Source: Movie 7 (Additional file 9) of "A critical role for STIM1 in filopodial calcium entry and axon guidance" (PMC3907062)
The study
The authors use cultured Xenopus spinal neurons and embryos to test whether store-operated calcium entry, and the proteins STIM1 and TRPC1, have a role in growth cone calcium signals and axon guidance. Netrin-1 is a guidance cue.

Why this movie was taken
It follows calcium in one growth cone and its filopodia before and after netrin-1 (10 ng/ml) is added to the bath. The neuron expresses Lck-GCaMP3, a membrane-tethered calcium indicator that reports calcium near the plasma membrane. No STIM1 or TRPC1 manipulation is mentioned for this movie. Cells grow on poly-D-lysine and laminin, in Modified Ringer solution (1 mM calcium) with Sp-cAMP (25 µM), added to counter laminin's lowering of cAMP. Single panel, wide-field fluorescence, 60X objective. Pseudocolour: black lowest, white highest signal. The label "Netrin-1" is absent in the first frame and present in the last. The printed clock runs from 0.0 to 717.2 s; capture is stated as every 200 ms, but the file appears to hold fewer distinct frames, about 2 s apart. No scale bar in the frames shown.

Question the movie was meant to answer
Does the calcium signal in the filopodia and growth cone differ before and after netrin-1 is added, and if so, where and when?

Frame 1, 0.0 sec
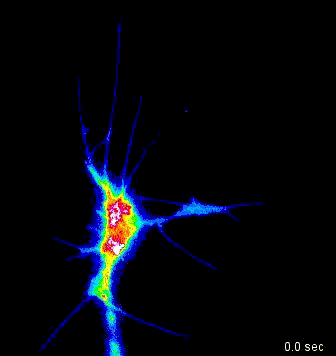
A Xenopus spinal axon ends here in a growth cone, the motile tip that reads guidance cues. Its axon shaft leads into a thick central domain, from which long filopodia fan out ahead and to the sides, and one side process broadens into a small, thin lamella. Actin bundles support filopodia, which carry cue receptors away from the body; netrin-1 acts through DCC-family receptors. In other work, calcium entering through plasma membrane channels, or released from the ER and then replenished by store-operated entry (STIM1 sensing depletion, TRPC1 a candidate channel), steers the cytoskeleton, and brief filopodial transients can influence turning. Lck-GCaMP3 sits at the membrane, so it can report calcium even in these slender protrusions, where little cytosol is available.

Netrin-1 is not yet present, so this is baseline. Signal is highest in the central domain, lower in the axon and lamella, and near the bottom of the scale along the filopodia, with no filopodium standing out as active. This gradient need not mean higher calcium in the centre: the indicator is single-wavelength, and wide-field light sums more membrane where the growth cone is thick. Changes over time at each site will be more telling, and a single frame cannot show whether spontaneous transients occur.

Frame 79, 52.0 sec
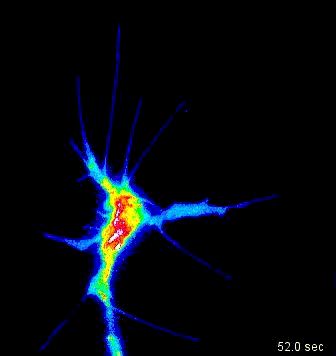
Before netrin-1 is present, the growth cone is already exploring by remodelling its actin edge. The faint forward filopodium and the one below the side process lengthen, while the tip filopodium of the side process reaches farther out. Their tips are probably adding actin faster than retrograde flow draws it back. A thin bridge between two leading filopodia moves toward the body over the first 17 s and is gone by 26.6 s, as the leading process broadens there; rearward flow and advancing membrane could both contribute. Veils also widen the process on the opposite flank and fill out the side lamella, probably by branched actin growth between filopodial bundles.

Lck-GCaMP3 signal shows no clear filopodial transient at the sampled times, so this extension does not visibly require a large, sustained calcium rise. The central domain's strongest signal shrinks to narrow streaks while the lamella holds steady. Calcium may have eased there, but local thinning or membrane rearrangement could do the same.

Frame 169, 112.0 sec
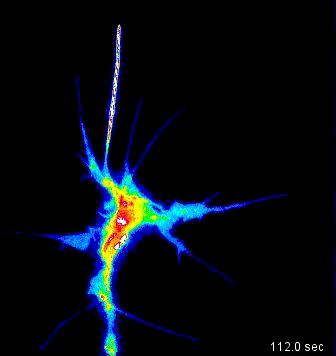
A spontaneous calcium signal has begun in one filopodium before any netrin-1 label appears, so this growth cone can generate local signals without the added cue. The longest forward filopodium is quiet at 73.2 s, and at 74.6 s its outer quarter is already intensely bright. The signal then moves inward, reaching about half the length by 82.6 s and most of the way to the base by 92 s, where it creeps only slightly farther. So sudden an onset at the tip, followed by slow inward spread, fits distal membrane channels opening and calcium moving down the shaft, although successive channel opening could look similar. These frames do not identify the channel.

The base stays dim and the central domain shows no matching surge, probably because buffering, extrusion and the larger volume there absorb the calcium. A neighbouring filopodium shows a weaker tip signal at 90.6 s that is nearly gone within about 5 s, whereas the first has lasted more than 35 s and continues. Its length barely changes, as expected if high calcium slows extension, though it was already nearly static. Quiet parts keep remodelling: the side process's neck widens and the opposite flank sends out a long filopodium.

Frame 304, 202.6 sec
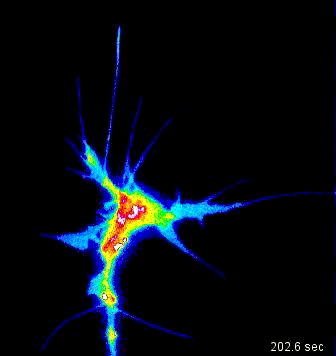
The long forward filopodium has ended its spontaneous calcium transient, still before netrin-1, but its outer third keeps flickering. Its Lck-GCaMP3 signal weakens along the shaft from about 133 s and withdraws to the tip by 137 s, so the event lasted about 60 s. Channel closure followed by calcium pumping and exchange would clear such a thin process quickly, and the remnant's position supports a distal source. After a quiet spell the outer part fires again from about 163 s in a train of short bursts, which suggests channels there opening repeatedly without enough influx to fill the shaft. The filopodium hardly changes length, so this transient neither collapsed it nor visibly boosted its growth.

Other filopodia now produce very short events: one axonal filopodium brightens for about a second near 153 s, and the forward neighbour lights along most of its length at 168.0 s and is nearly dark within 3 s. Such flashes need only a brief channel opening and fast removal. Remodelling continues around them: the opposite flank's long filopodium retracts, while the side process's tip filopodium extends rapidly after 172 s. The central domain's strongest signal gradually spreads toward the side process, and a spot strengthens in the axon. Higher calcium is possible, but accumulating indicator-bearing membrane or local thickening could also explain these slow changes.

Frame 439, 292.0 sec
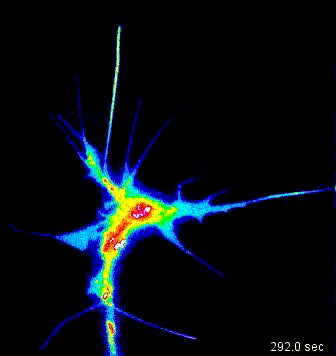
Still with no netrin-1 label, the growth cone's spontaneous activity becomes more frequent and involves more sites. The long forward filopodium weakens by 232 s, then brightens again partway along its shaft near 242 s. This peak moves toward the base by 252 s, and at about 254 s the tip and most of the shaft turn bright and stay so through 292.0 s. Channels along the shaft, as well as distal ones, therefore seem able to open.

The side process's tip filopodium fires separately. It lights near its base at about 263 s, and the brightest stretch lies farther out by 278 s before fading by 292.0 s, so here the active zone shifts outward. Weaker, brief rises appear in a leading-process filopodium, a second side-process filopodium, the one below the side process and the tip of an axonal one. The axon behind its paired filopodia also flashes, about eight times between 219 and 291 s, each lasting only 1 to 3 s at the same bead. Switching on and off so fast at a fixed place fits calcium transients better than passing membrane. None of these events is matched by a central surge; the peak there contracts and finally weakens, which suggests local triggers.

The lamella's filopodium lengthens markedly without a clear transient, so a sustained calcium rise still looks unnecessary for extension. Any netrin-1 effect must be judged against this active baseline.

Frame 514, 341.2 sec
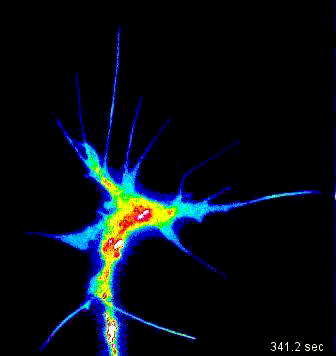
Still without a netrin-1 label, local signalling spreads to the axon and its filopodia. One axonal filopodium brightens at its tip by 300.0 s, along most of its length by 317.2 s, and peaks near 333 s, so distal influx is plausible here. The opposite axonal filopodium rises later, first near its base after about 331 s and along its whole length by 341.2 s.

Near 330 s the axon just behind these filopodia turns from a small bead into a broad, near-saturating signal within a single 1.3 s step, and stays so for about 10 s before breaking into spots. The same bead flashed briefly several times earlier, so this is most likely a longer calcium transient at that site; arriving membrane could hardly appear so suddenly in place, and much of the apparent widening is probably glow from the bright signal. It comes too late to have started the first axonal filopodium's transient, but calcium spreading from it could have helped recruit the second, which lights from its base. The central domain does not surge with it.

The long forward filopodium decays unevenly to near baseline, while the side process's tip filopodium dims, then fires again by 325.2 s and probably shortens by 341.2 s. A neighbouring filopodium on that process extends markedly without a bright transient, whereas the lamella's dim filopodium retracts. Calcium level alone therefore does not predict the direction of length change.

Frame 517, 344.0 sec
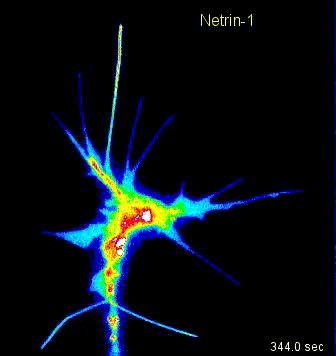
At the first sight of the netrin-1 label, the long forward filopodium is in a strong calcium transient, brightest toward its tip, as expected for distal influx. Netrin-1 receptors could have opened membrane channels there, but this filopodium had already fired repeatedly without the added cue, so one event does not establish a response. Both axonal filopodia are also lit, as they were just before the label.

The onset cannot be timed. Within a stated 1.4 s, a bent filopodium on the side process shrinks to a stub, its neighbour and the filopodium below lengthen, the tip filopodium's transient fades, and the axon's intense signal falls back to small beads. From 342.6 to 344.0 s, by contrast, almost nothing changes. So many simultaneous rearrangements probably mean recording paused while netrin-1 was added, hiding the earliest response.

Signal rises along the leading process and modestly at a central spot, without a general surge, and the other forward filopodia stay dim. If netrin-1 is acting already, its calcium effect remains local.

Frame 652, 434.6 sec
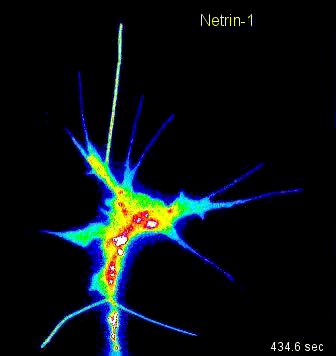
With netrin-1 present, the long forward filopodium stays active for at least 90 s, longer than its earlier transients, but the active stretch moves along it. At first only the outer part is bright; near 361 s the signal reaches toward the base. From about 387 to 420 s the outer half mostly fades while the inner shaft stays bright, and by 430 s the whole length is bright again. A shaft bright without its tip cannot simply be fed from the tip, so channels nearer the base probably open too. Its length stays nearly fixed.

The lamella now shows its first clear calcium rise: it brightens from about 365 s, its filopodium lights at 376 s and fires again near 398 to 408 s, and the signal ebbs by 418.6 s before partly returning. Netrin-1 may have made membrane channels there easier to open, but chance recruitment in an already active growth cone remains possible. Both axonal filopodia stay lit at varying strength, while most other forward filopodia stay dim, so activation is selective.

The axon's bead keeps switching, bright near 350 s, dimmer from about 375 s and bright again from about 407 s, which suggests bouts of calcium entry. Spots at the axon's junction with the growth cone strengthen more gradually, as accumulating membrane might. A side-process filopodium lengthens without a strong transient, whereas one on the leading process retracts.

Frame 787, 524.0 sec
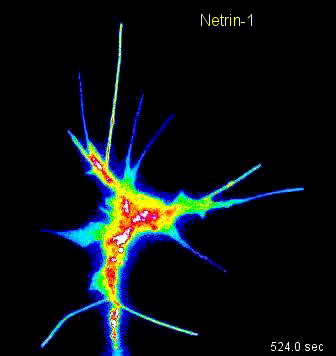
With netrin-1 present, calcium activity persists and recruits the side process. Its shorter filopodium, dim at 434.6 s, lights along its whole length at 436 s and stays active through 524.0 s; so fast and uniform an onset suggests channels opening along the shaft. The neck beneath peaks near 448 s, dips and rises again. The longer filopodium next to it brightens more weakly, mostly at the end. The long forward filopodium remains active apart from a brief fall near 443 s, extending its activity to about 180 s, so influx there keeps matching removal.

Other sites join for different lengths of time. One forward filopodium lights only for about 8 s near 447 s and again around 480 to 494 s, a leading-process filopodium becomes weakly active near 473 s and stays so, and one axonal filopodium turns intensely bright from about 519 s. The lamella fires again from about 441 to 459 s, then settles lower.

The central domain brightens broadly around 478.6 s, after the axon behind it turns bright near 468 s, then partly declines by 493.2 s. A rise and fall this quick favours calcium over arriving membrane, and ER release could contribute, though its origin cannot be seen. The leading process climbs separately from about 505 s, strongest at 524.0 s. Netrin-1 may favour sustained influx at selected sites, though spontaneous drift remains possible. The active filopodia barely change length, whereas the dim one below the side process retracts.

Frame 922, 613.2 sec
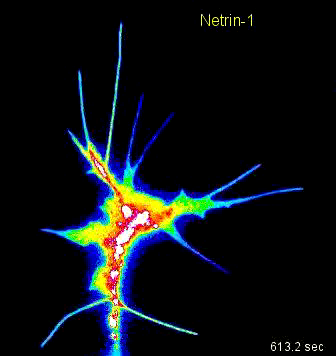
With netrin-1 present, calcium activity shifts from the leading process to the rear of the growth cone. The leading process peaks at about 540 to 555 s, then declines, while the side process and its shorter filopodium also fade. The lamella rises, dips near 570 s, then climbs to its strongest signal yet around 600 s and is still high at 613.2 s. The central domain, axon junction and small flanking veil rise with it, which supports a regional calcium increase. Membrane influx, ER release or both could drive it, although the intense central spots may still include accumulated membrane.

A leading-process filopodium that was weakly active grows stronger after about 560 s and stays so, whereas a forward one rises near 544 s and fades over about 40 s. The long forward filopodium weakens, its outer part more than its base, but remains active after about 270 s. One axonal filopodium stays intensely bright throughout, so these two sites sustain influx while their neighbours do not; netrin-1 may prolong it there.

The filopodia now hardly change length, unlike during baseline. Sustained calcium could stabilise them, but dim ones are equally still, so local calcium alone cannot explain the slowdown; time on the substrate or prolonged imaging might contribute.

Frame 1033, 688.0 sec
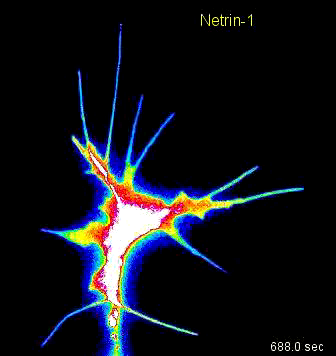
With netrin-1 present, the growth cone enters its broadest calcium rise so far. After 650.6 s, saturated central spots merge, and by 688.0 s Lck-GCaMP3 signal saturates across the central domain and axon junction. The side process, flanking veil and leading process rise too. So rapid and shared an increase favours calcium over membrane accumulation, although resident membrane still adds signal. Membrane influx and ER release could both contribute, with store-operated entry possibly sustaining the rise; these frames cannot distinguish them.

The axon behind its paired filopodia keeps separate spots, so the surge largely stays within the growth cone. Several filopodia join: one dim forward filopodium brightens by 650.6 s, ahead of the main surge, whereas its neighbour and the side-process tip filopodium rise later, probably helped by calcium spreading outward. The long forward filopodium instead weakens, and the lamella fluctuates, so local influx and removal still differ. No comparable surge was seen before netrin-1, but its delay leaves causation unproven. One leading-process filopodium shortens slightly; most barely move.

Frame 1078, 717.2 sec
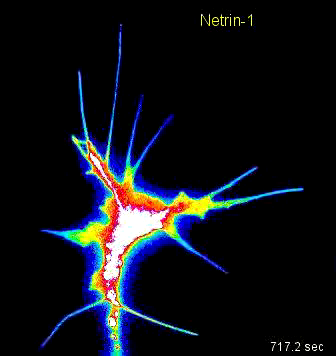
The growth cone's broad calcium surge is starting to subside with netrin-1 still present, unevenly and from the rear. At the axon junction, the saturated Lck-GCaMP3 signal frays from 693.2 s and breaks into separate spots by 717.2 s, and the flanking veil and lamella fade. The side process holds until about 702.6 s, then declines, along with its filopodia. This shared fall within 30 s supports a calcium rise now being cleared by pumps, exchangers and ER uptake. The spots left behind are probably indicator-rich membrane that the surge had masked. The central domain remains mostly saturated, so a decline there could go largely undetected.

The two middle forward filopodia dim early, whereas the axonal filopodium that has been intensely bright since about 519 s stays so, and the one across the axon from it weakens toward its tip; control therefore remains local. A gap opens in the leading process's tip veil, but filopodia barely change length. Overall, activity after netrin-1 is more prolonged and eventually growth-cone-wide, but one spontaneously active cell cannot establish netrin-1 as the cause.

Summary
This *Xenopus* growth cone explores with actin-supported filopodia, whose membranes can admit calcium locally. Lck-GCaMP3 reports calcium near that membrane, although thickness and membrane content also affect its signal. Before netrin-1, the filopodia extended and retracted while firing spontaneously. The long forward filopodium lit at its tip at 74.6 s, filled inward and stayed active until about 136 s; its outer part then fired in short bursts, and most of it fired again from about 254 to 298 s. Other filopodia flashed for seconds or, from about 263 s, fired for longer, and a bead in the axon flashed from about 219 s. The centre showed no matching surge.

After netrin-1 appeared at 342.6 s, the long filopodium stayed active for about 270 s, its bright stretch shifting along the shaft, then weakened. The lamella fired at 376 s, a side-process filopodium from 436 s, one axonal filopodium very strongly from 519 s, and the leading process peaked around 540 to 555 s. The centre rose briefly near 479 s. A growth-cone-wide rise built from about 600 s, became broadest near 688 s, then began subsiding at its rear by 717.2 s. Shared rises and falls in separate regions favour a real calcium change, probably from membrane influx, ER release or both.

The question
The movie answers this partly. Calcium signal clearly differs between periods. Before netrin-1, events were local and mostly brief, with the growth cone largely dim outside its centre (0.0, 202.6 s). Afterwards, activity lasted longer in the long forward, side-process and axonal filopodia (344.0, 524.0 s), and later signal rose across the central domain, side and leading processes, lamella and axon junction (598.6 to 717.2 s). The area in the upper display range grew by about a third from 52 s to the end of baseline, but nearly fourfold from the first netrin-1 frame to 688 s. The two middle forward filopodia stayed the least active, firing only briefly or weakly.

Cause is not established. Both axonal filopodia and the side process's tip filopodium had become active before the label, recording probably paused around the addition, the broad rise came minutes later, and this is one cell without a vehicle control. In the paper's movie of spontaneous activity, an untreated growth cone showed only local events over 419 s and no such surge, but its bright area also drifted up by roughly 45%, so some slow rise is expected without netrin-1. STIM1 and TRPC1 were not tested here.

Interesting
First, the long forward filopodium fired for tens of seconds before netrin-1, while its forward neighbours stayed dark apart from rare flashes of a few seconds. It may hold a persistent cluster of channels or receptors, and since its bright stretch sometimes began at the tip and sometimes along the shaft, more than one cluster is likely. I am confident about the repeated firing, but not the cause. Imaging calcium with tagged channels, or removing calcium locally at its tip, would test this.

Second, filopodial remodelling slowed, but netrin-1 need not be the reason. The growth cone's outline was already changing less before the cue was added, some filopodia still extended and retracted for about two minutes afterwards, and the untreated growth cone slowed by about half over a similar time. Settling on the substrate or phototoxicity could explain it. I am fairly sure of the slowing and doubt that it is a netrin-1 effect. Vehicle-treated cells at equal and reduced light dose, with actin imaging, would separate these.

Third, the broad rise came about five minutes after netrin-1, while the long filopodium was weakening. Longer global calcium signals in growth cones are thought to involve calcium-induced release from stores (PMC2734570), so central calcium may depend on slow ER release and store refilling rather than simple summation of filopodial influx. My confidence is low to moderate. Simultaneous ER and cytosolic calcium imaging, with release or store-operated entry blocked, would test it.

